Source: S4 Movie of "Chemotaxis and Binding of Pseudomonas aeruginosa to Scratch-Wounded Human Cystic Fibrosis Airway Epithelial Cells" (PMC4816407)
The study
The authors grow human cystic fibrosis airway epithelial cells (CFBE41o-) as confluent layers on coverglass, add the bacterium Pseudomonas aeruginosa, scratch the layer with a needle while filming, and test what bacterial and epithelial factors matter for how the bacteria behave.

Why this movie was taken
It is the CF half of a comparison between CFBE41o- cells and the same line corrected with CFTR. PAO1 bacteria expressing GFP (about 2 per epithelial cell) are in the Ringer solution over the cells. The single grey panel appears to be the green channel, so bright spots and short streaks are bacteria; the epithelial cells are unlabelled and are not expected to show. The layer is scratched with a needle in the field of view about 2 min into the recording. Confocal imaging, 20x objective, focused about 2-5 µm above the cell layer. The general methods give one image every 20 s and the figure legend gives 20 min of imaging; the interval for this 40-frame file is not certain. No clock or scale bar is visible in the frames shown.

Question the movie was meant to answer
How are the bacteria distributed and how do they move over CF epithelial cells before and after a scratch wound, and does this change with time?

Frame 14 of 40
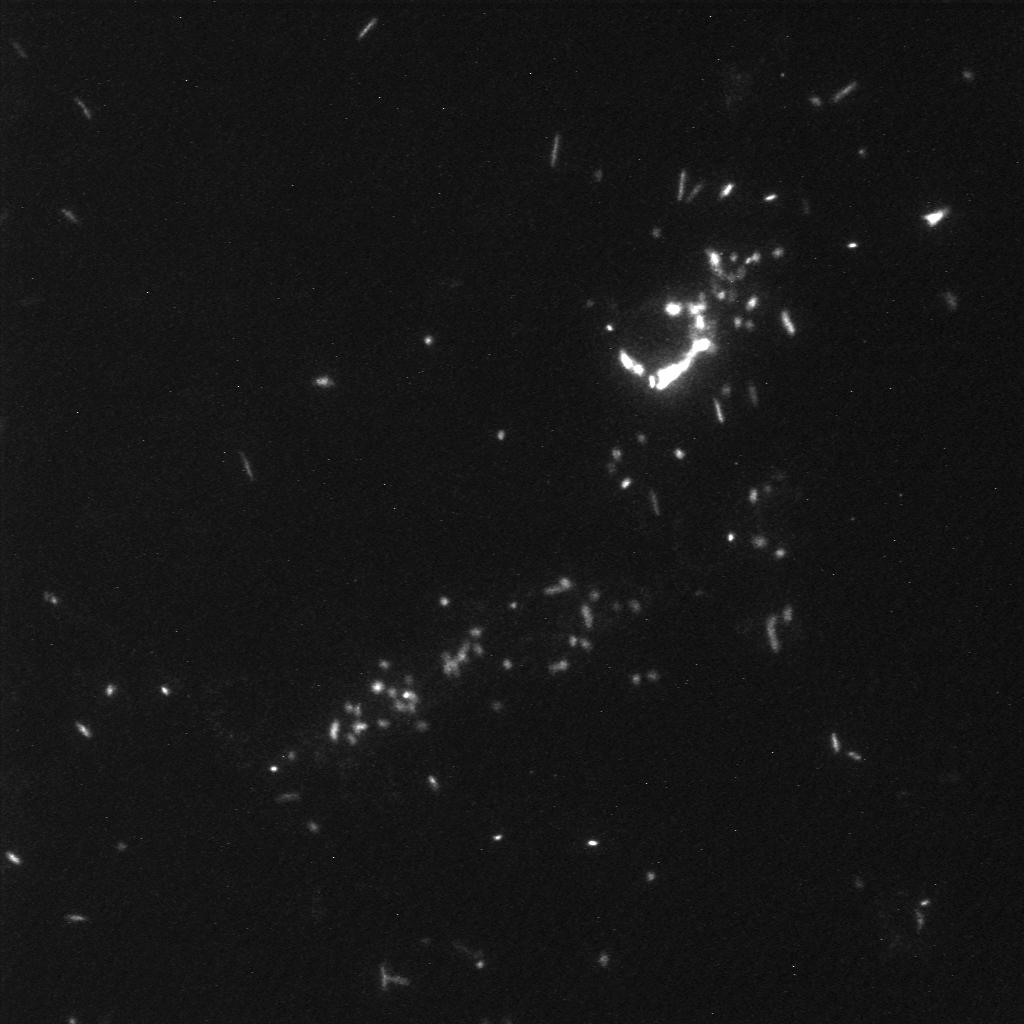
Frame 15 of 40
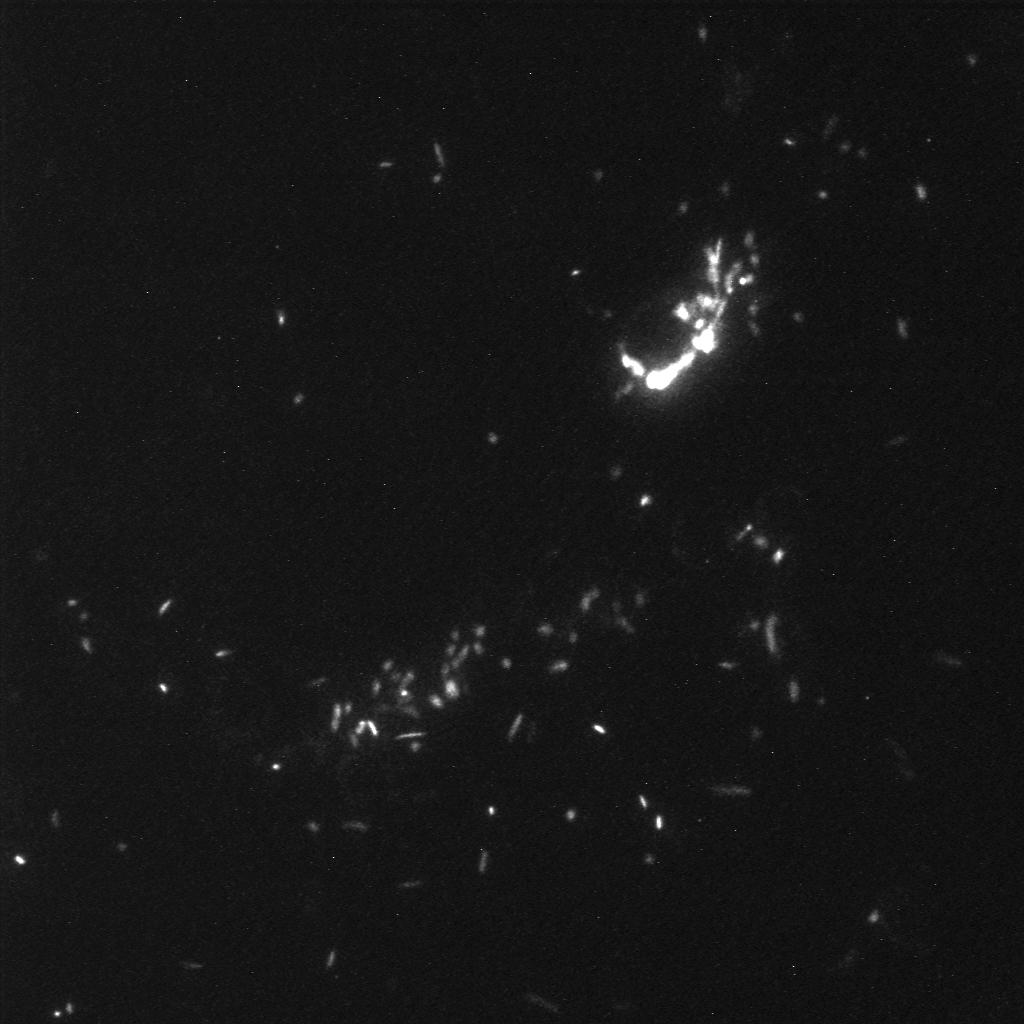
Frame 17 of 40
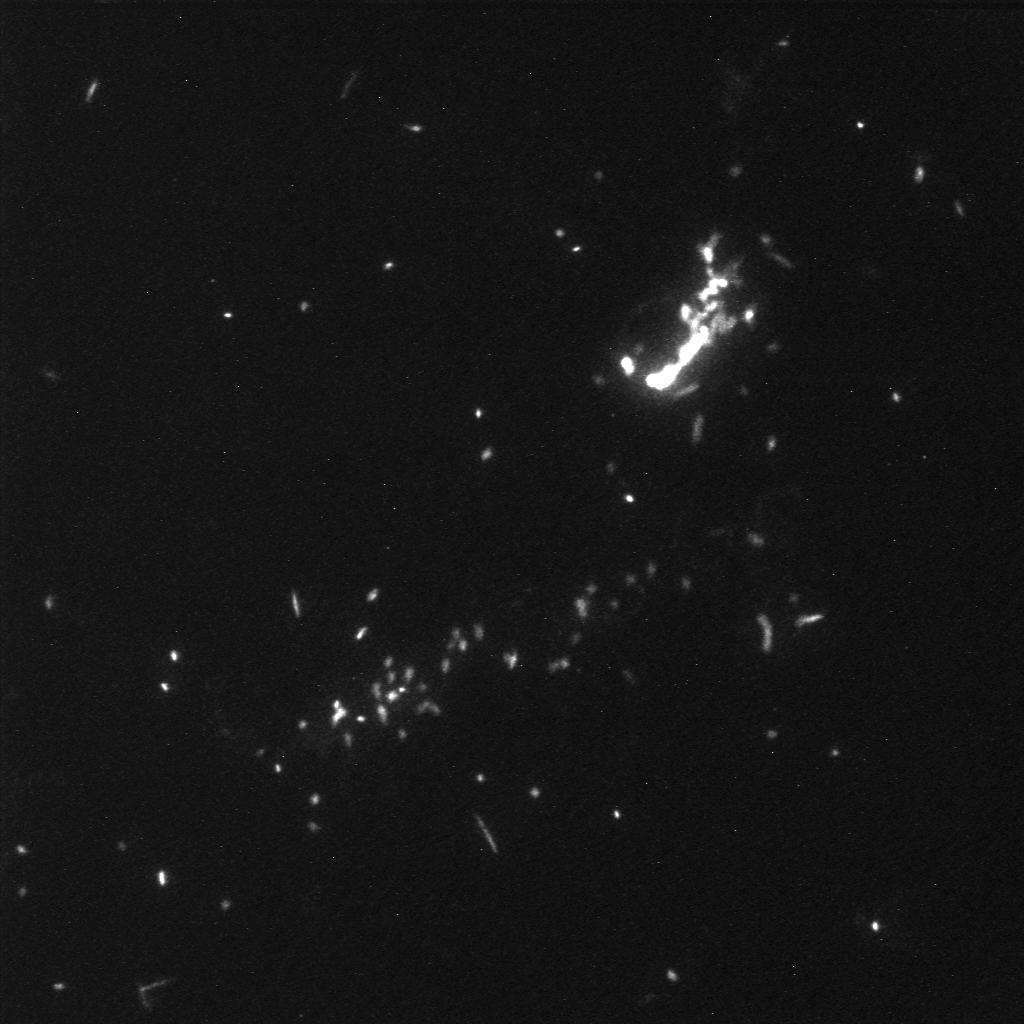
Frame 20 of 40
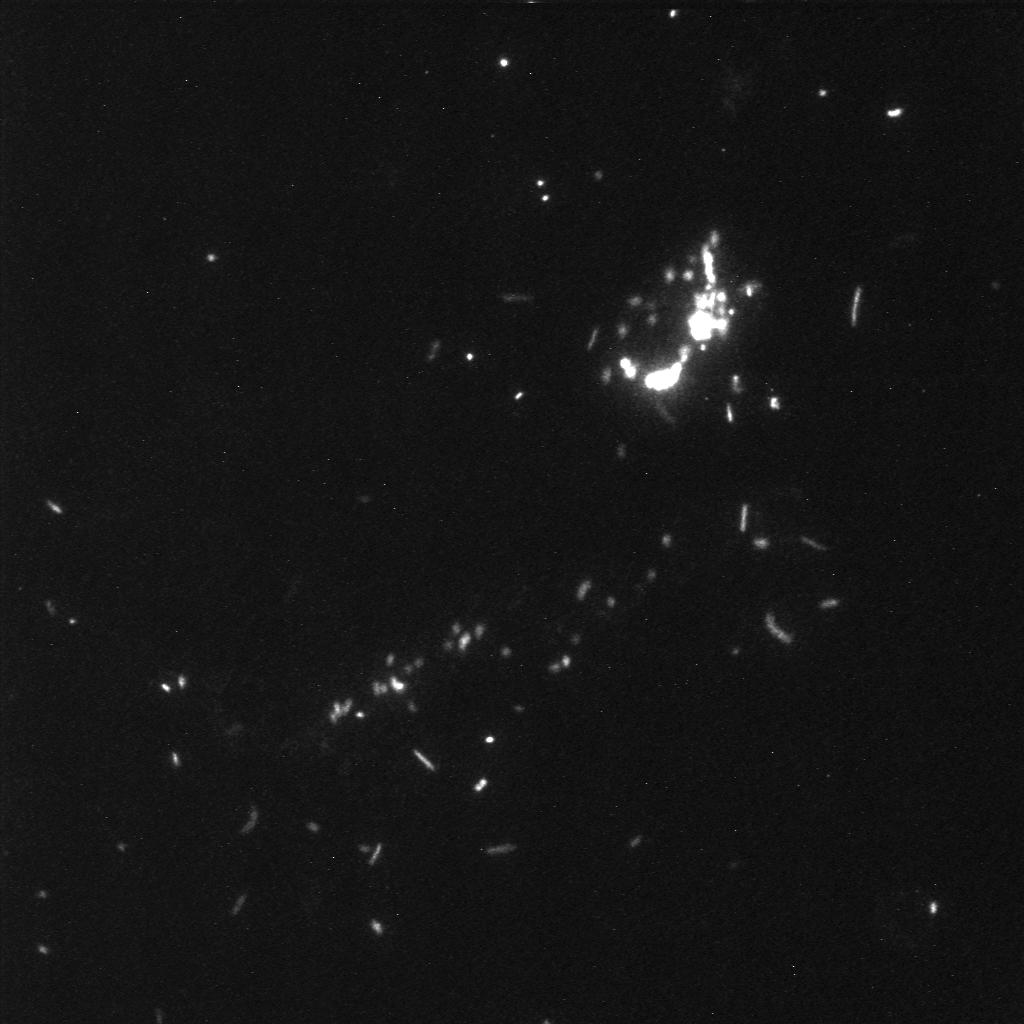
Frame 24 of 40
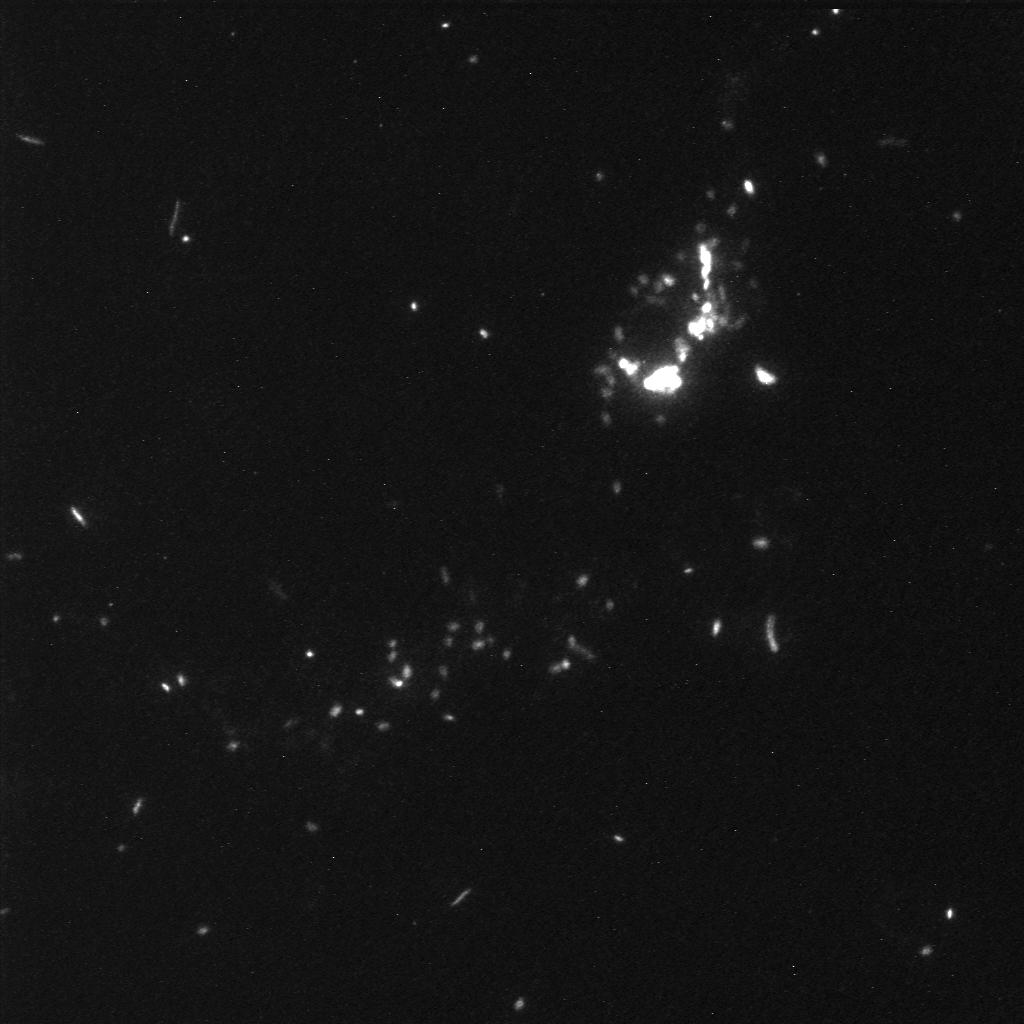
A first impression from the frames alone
One bacterium stays on a second cell-like ring for most of the movie without seeding an aggregate. Frames: a faint second outline can be made out at times (about frames 16, 21-27 and 34-39). One dim spot at its lower-left edge stays at or near the same site from about frame 14 to 40, while early neighbours leave. The main ring also starts with a few rim spots (frames 7-8) but carries a dense aggregate within a few frames. Inference: neither a ring-shaped cell nor one attached founder is enough. The main ring may differ in membrane integrity, exposed matrix or DNA, or in how long it leaks. Alternatively, aggregation may need a threshold number of founders while traffic is heavy. The notes do not describe this comparison.

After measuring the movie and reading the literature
Most attached bacteria gather no clump
In this film of a scratched cell layer, one bacterium stays fixed at the edge of a cell outline without gathering a dense clump, and so did bacteria at all 17 lasting attachment sites counted away from the one cell that did; why that cell differs is untested.

The cause of the contrast cannot be tested in this movie: there is no dead-cell, membrane or DNA stain and no height data. What can be checked is the contrast itself, and it is there.

A second cell-like outline lies between the clump-bearing ring and the tethered streak. Its rim contrast exceeds all 300 random placements. A bacterium is held at its lower-left edge from frame 11, perhaps 9, to the end. It appears only after the wound and shifts position by several pixels, so it is not fixed debris, and its brightness stays flat, so no lasting partner is seen. Whether it sits on that cell or just beside it is unknown.

The second ring is ordinary. Outside the main ring there are 17 lasting attachment sites that begin by frame 16, and 0 of 17 becomes dense; two end slightly larger than they began. The main ring was left out of this count by design. Lone pinned bacteria are also most common in S5 and in S12 outside its dense patches, which my counter splits poorly.

What sets the main ring apart? Of five rings measured it alone stood out in frames 4-6, before a detected bacterium came within 84 px. A third ring received the most early sightings and kept none, though counts per ring were three to seven. These points favour a difference between sites. Other results count against a simple version. The second rim later became nearly as bright without a clump. Part of the main excess may predate the wound. Across S4, S5 and S12 a pre-arrival outline predicted later load weakly (rho 0.22, 0.11, 0.22), and early traffic did better (0.39, 0.17, 0.49). The main ring also held three bacteria at frame 8 and four or five at frame 9, so a threshold of founders remains open. In S1, PI uptake predicted load poorly, and the densest lasting patch was almost PI-negative.

Fig 3A pictures the clump and single bacteria without comment, and its measured circle misses both rings. Fig 8A shows clumps and singles on one rinsed wound. The nearest opened paper, PMC5158079, already reports site-limited aggregation on dead cells with very variable numbers, and PMC4223071 cites a sentinel-then-recruitment sequence. What remains is a small count: on this wound, a lasting attached bacterium did not by itself lead to a clump. Repeats with cell stains and height, scored by founder number, would be needed to say why.

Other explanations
1. Traffic or a threshold of held founders decides (about 30%). For: main had 3 then 4-5 at frames 8-9, the second ring about one; early traffic predicts late load better than outline in S4, S5 and S12. Against: third ring had most sightings and kept none; the wound-edge arc had many attached bacteria and heavy traffic but no dense clump. Not excluded.
2. Shape trap: near-surface swimmers stop at the base of a tall cell (about 15% as main cause). For: main is the clearest outline in a plane 2-5 µm above the layer and bacteria line part of its edge. Against or missing: no height data; second ring also appears in the plane.
3. Membrane failure scored by PI as sole cause (about 5%). In S1, three early-PI objects had 18-23% green cover, two others with early traces had 7-9%, and the densest lasting patch (59% occupancy) was nearly PI-negative in frames 25-36.
4. Debris or noise (under 3%): absent early, moves, and 0 of 300 random rings match.
Separately, the spot may sit on glass or a neighbour beside the outline (about 20%); no cell stain can settle it.

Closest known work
Nearest: PMC5158079 (passages opened): P. aeruginosa aggregates on extruded apoptotic and necrotic cells by recruitment in minutes, 6 to 300 bacteria each; 94% of surface bacteria are in aggregates, so single ones are known. Differs: polarised MDCK, mainly fixed at hours, no fresh scratch.
PMC4223071 (passages opened): cites time-lapse work where a 'sentinel' is followed by 1-2 bacteria and then many. Here lone wild-type bacteria at 17 of 17 sites did not lead to a dense clump; failure rates are not given in passages read.
PMC4816407 (source, opened): same data; transient swarming, then few immobilised; no founder comparison.
PMC3406100 (passages opened): Salmonella stops at the base of rounded cells; gives the shape rival.
PMC5155295 (passages opened): P. aeruginosa swimming near cells; which motion leads to attachment left open.
Left as new: only the count of lasting attachments without clumps beside one clump on a fresh wound.

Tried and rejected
Debris or hot pixel (arrives late, moves). Random-ring noise (0 of 300). First radial ring score (failed control). A lack of early visits to the second ring (similar per rim length, small counts). PI alone as predictor in S1. Pre-arrival outline as a general predictor (rho 0.11-0.22, weaker than early traffic; S12's largest patch tiles rank only 0.56-0.84 for outline). My earlier 'about 20 bacteria' was replaced by a merged count of 17 sites.

